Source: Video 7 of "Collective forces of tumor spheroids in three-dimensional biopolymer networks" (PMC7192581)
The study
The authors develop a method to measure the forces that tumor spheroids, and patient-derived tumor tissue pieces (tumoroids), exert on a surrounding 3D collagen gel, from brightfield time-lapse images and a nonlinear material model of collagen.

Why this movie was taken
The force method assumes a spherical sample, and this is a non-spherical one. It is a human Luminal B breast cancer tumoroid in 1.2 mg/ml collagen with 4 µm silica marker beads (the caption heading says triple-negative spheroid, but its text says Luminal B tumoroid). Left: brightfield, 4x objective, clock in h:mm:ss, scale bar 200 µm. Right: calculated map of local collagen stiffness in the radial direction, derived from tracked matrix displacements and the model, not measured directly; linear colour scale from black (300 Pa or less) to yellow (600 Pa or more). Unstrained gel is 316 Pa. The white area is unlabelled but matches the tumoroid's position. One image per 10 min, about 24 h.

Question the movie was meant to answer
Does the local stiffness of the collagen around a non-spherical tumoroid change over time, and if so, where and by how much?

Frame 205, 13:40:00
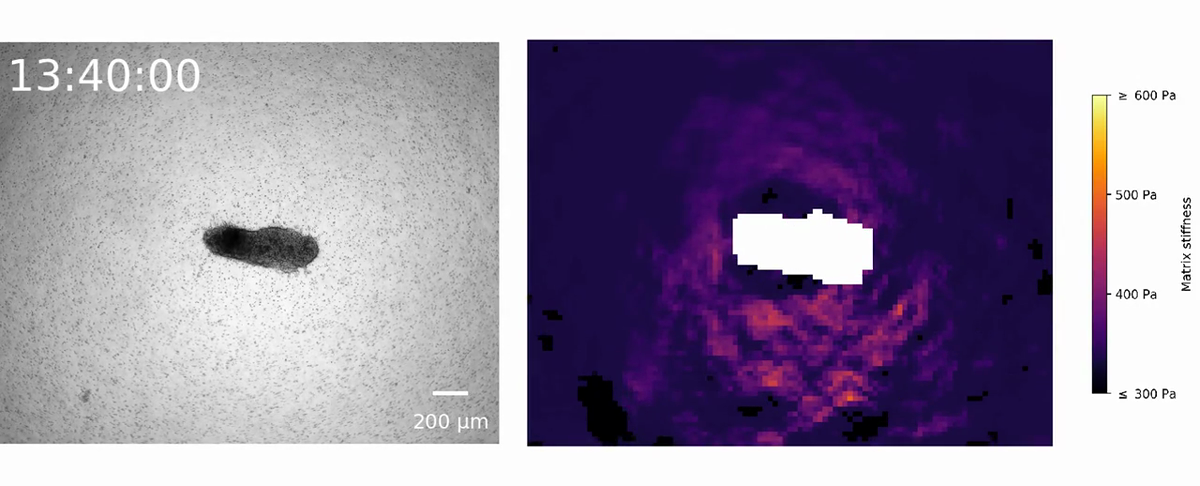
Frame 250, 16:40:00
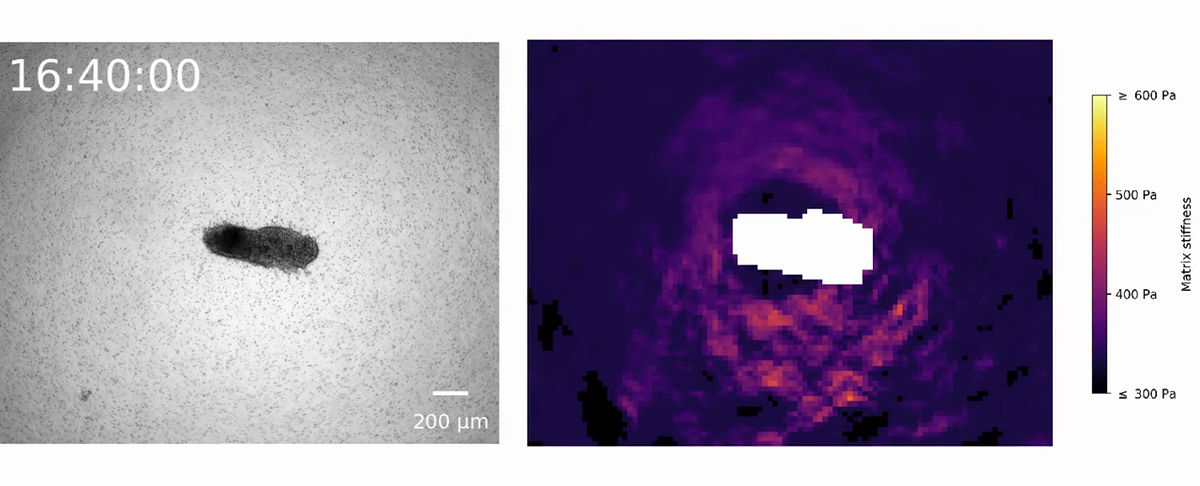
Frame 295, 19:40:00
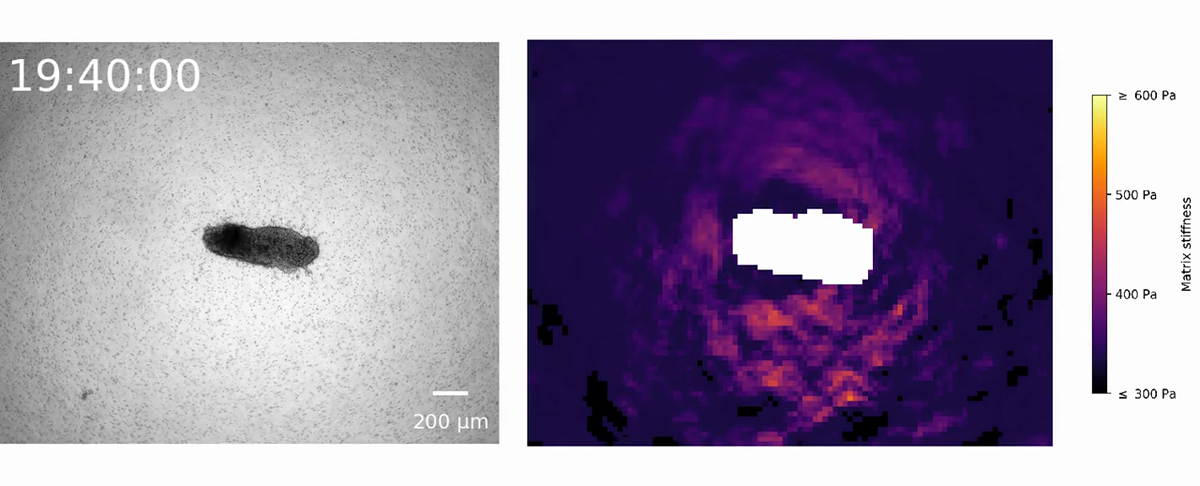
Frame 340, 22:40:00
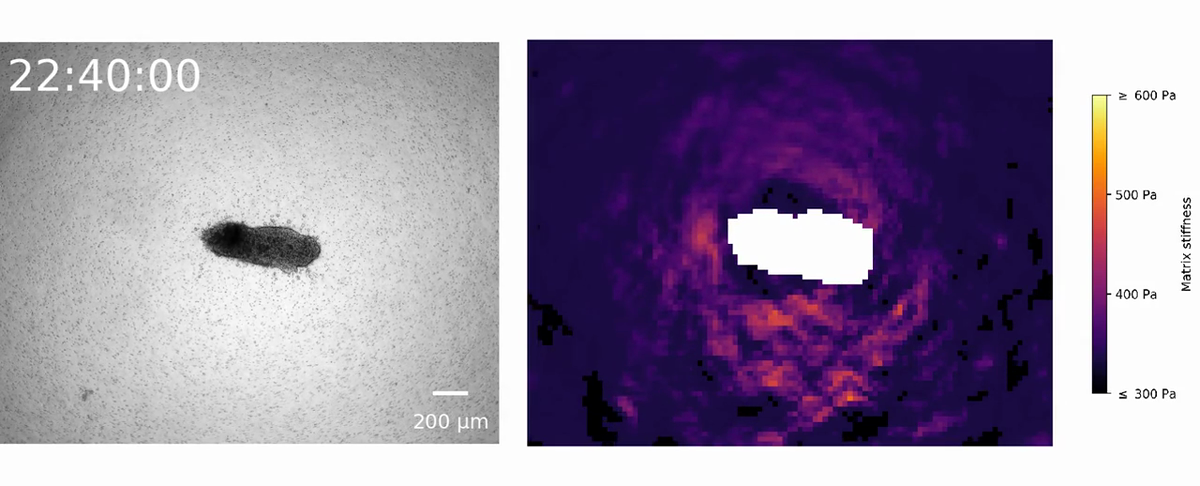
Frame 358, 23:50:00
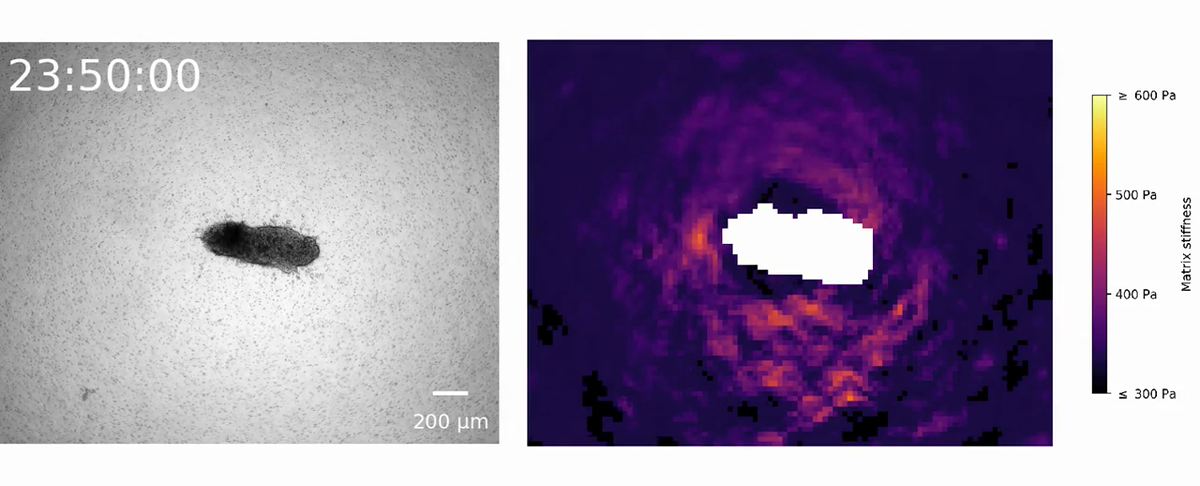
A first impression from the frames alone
A compact stiff focus builds late ahead of one tip while the tip turns pointed and advances. After hours near balance, one patch off the denser end brightens from about 17:40 and becomes one of the strongest spots by 23:50. Over the last hours the tip sends out a process and the segmented edge advances toward it. The patch stays nearly fixed or shifts slightly outward as the edge approaches, with near-baseline gel in between. A tensed focus that precedes the tip's change could mean fibers tighten first and then guide cells along them. The reverse, cells reaching forward and pulling, is also possible. That tensed, aligned collagen can guide invasion is established elsewhere; the order and cause here are inferred from one event.

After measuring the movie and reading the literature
Gel tightens as a tumor tip grows
In one film of one breast tumor piece, the collagen beyond one end is pulled tighter around the time cells there reach out; which comes first cannot be told, and the detached look of the tight spot may come partly from how the map was calculated.

This rests on one tip of one tumoroid in one film. Cause was not tested, and measures of the order disagree.

A piece of breast tumor in collagen pulls on the gel and, late in the film, its dense end changes from blunt to pointed. The first reader saw a bright spot of calculated stiffness grow off that end and asked whether the gel tightens first and then guides the cells.

The brightening is real in the map: 332 to 468 Pa, beginning by about 6 h, with a plateau, a step near 18.5 h, a pause and a climb after 20.8 h. The tip change is real. In Video 6, the same tumoroid at higher resolution, spikes reach about 42 µm while the body advances about 13 µm. The spike end leaves its earlier range of positions only from about 20.7 h.

Tracked beads show the pull level from 17.7 to 20 h, then doubling by 23 h. The breaks in bead strain, patch and process length overlap. That fits tightening together with outgrowth. But the map step, and my own window tracking at the patch, rise before 20 h, while the robust beads and the sector test do not. Two measures on each side leave the order open. The size is also uncertain: the bead interval touches zero, and another sector changes as much in the opposite direction. Other protruding sides show no gain.

The detached look may come partly from the calculation. Stiffness uses displacement differences over a whole window. With 40 px windows the strain stays at 2.3-2.6% closer to the tip than the map's peak, but it turns negative at the innermost position, and masking the tumor does not fully remove this. A few features beside the tip also move less. So true slack beside the tip is not excluded. A dull band beside the mask appears in both stiffness maps.

The source paper notes asymmetric stiffening and cites this video, but not this event. Strong bead pull in front of an elongating breast-tissue tip, with the proposed laser cut, is published in PMC8115695; in spheroids PMC11078555 found no strong link between direction of pull and spreading. What is left is one further case.

Verdict: late tension at a growing tip, most likely ordinary traction; whether it leads cannot be told, and guidance is untested.

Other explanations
(1) Tension rises first: 18%; that it then guides cells is untested. For: the map steps from 376 to 400 Pa at 18.3-18.9 h, before spikes; my window tracking at the patch also rises from 18 to 20 h (1.88 to 2.11% with 64 px, 1.81 to 2.10% with 40 px), as much as or more than from 20 to 22 h; beads near the tip moved 0.46-0.56 px at 18-19 h against 0.05-0.10 px far out. Against: robust bead strain shows no lasting rise from 17.7 to 20 h (0.00005, interval -0.0034 to 0.0030), and the tip sector gains nothing from 18 to 20 h. So two measures for, two against. (2) Tracking artefact with no real strain: 14%. For: bead interval includes zero; sector scatter as large as the signal. Against: masking leaves strain at x=264-320 unchanged within 0.01%. (3) Stage drift or reference error: 5%; against: corner-drift correction leaves the gain and other sectors do not gain together. (4) Real slack or pushed gel directly beside the tip, compatible with the leading account: not excluded.

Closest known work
PMC8115695 (passages opened), nearest: human mammary organoid branches in collagen with tracer beads; strongest bead displacement in front of the branch tip, falling with angle, accumulating as the branch elongates; laser ablation in front of the branch relaxes it. Same: pull toward an advancing breast-tissue tip. Differs: normal basal cells, days not hours, no stiffness map; outward cell motion there mostly goes with matrix relaxation. Left as new: only that something similar is seen once, at one tip of one Luminal B tumoroid. PMC11078555 (opened): spheroids and patient explants; in spheroids no strong correlation between direction of displacement and local spreading. PMC4791242 (opened): fibrosarcoma spheroids pull strongly before invasion; whole spheroid. PMC7854660 (opened): contraction varies with position. PMC8887745, PMC10605924 (search summaries only): radial fibers bias invasion; long protrusions.

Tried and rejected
A first masking run gave identical values masked and unmasked because the mask had probably picked the wrong region; repeated with a checked mask. Line-fit near-zone bead strain fell to -0.07 because of features carried at the tip; replaced by medians excluding jumpy tracks, which also removes information about the innermost gel. White-edge interpolation at map x>=194 gives false high values and was excluded from the core. Small-window replicates matched the map less well (Spearman 0.26-0.43) than 64 px windows. My earlier statement that spikes are visible before the strain rises was too strong and is withdrawn.

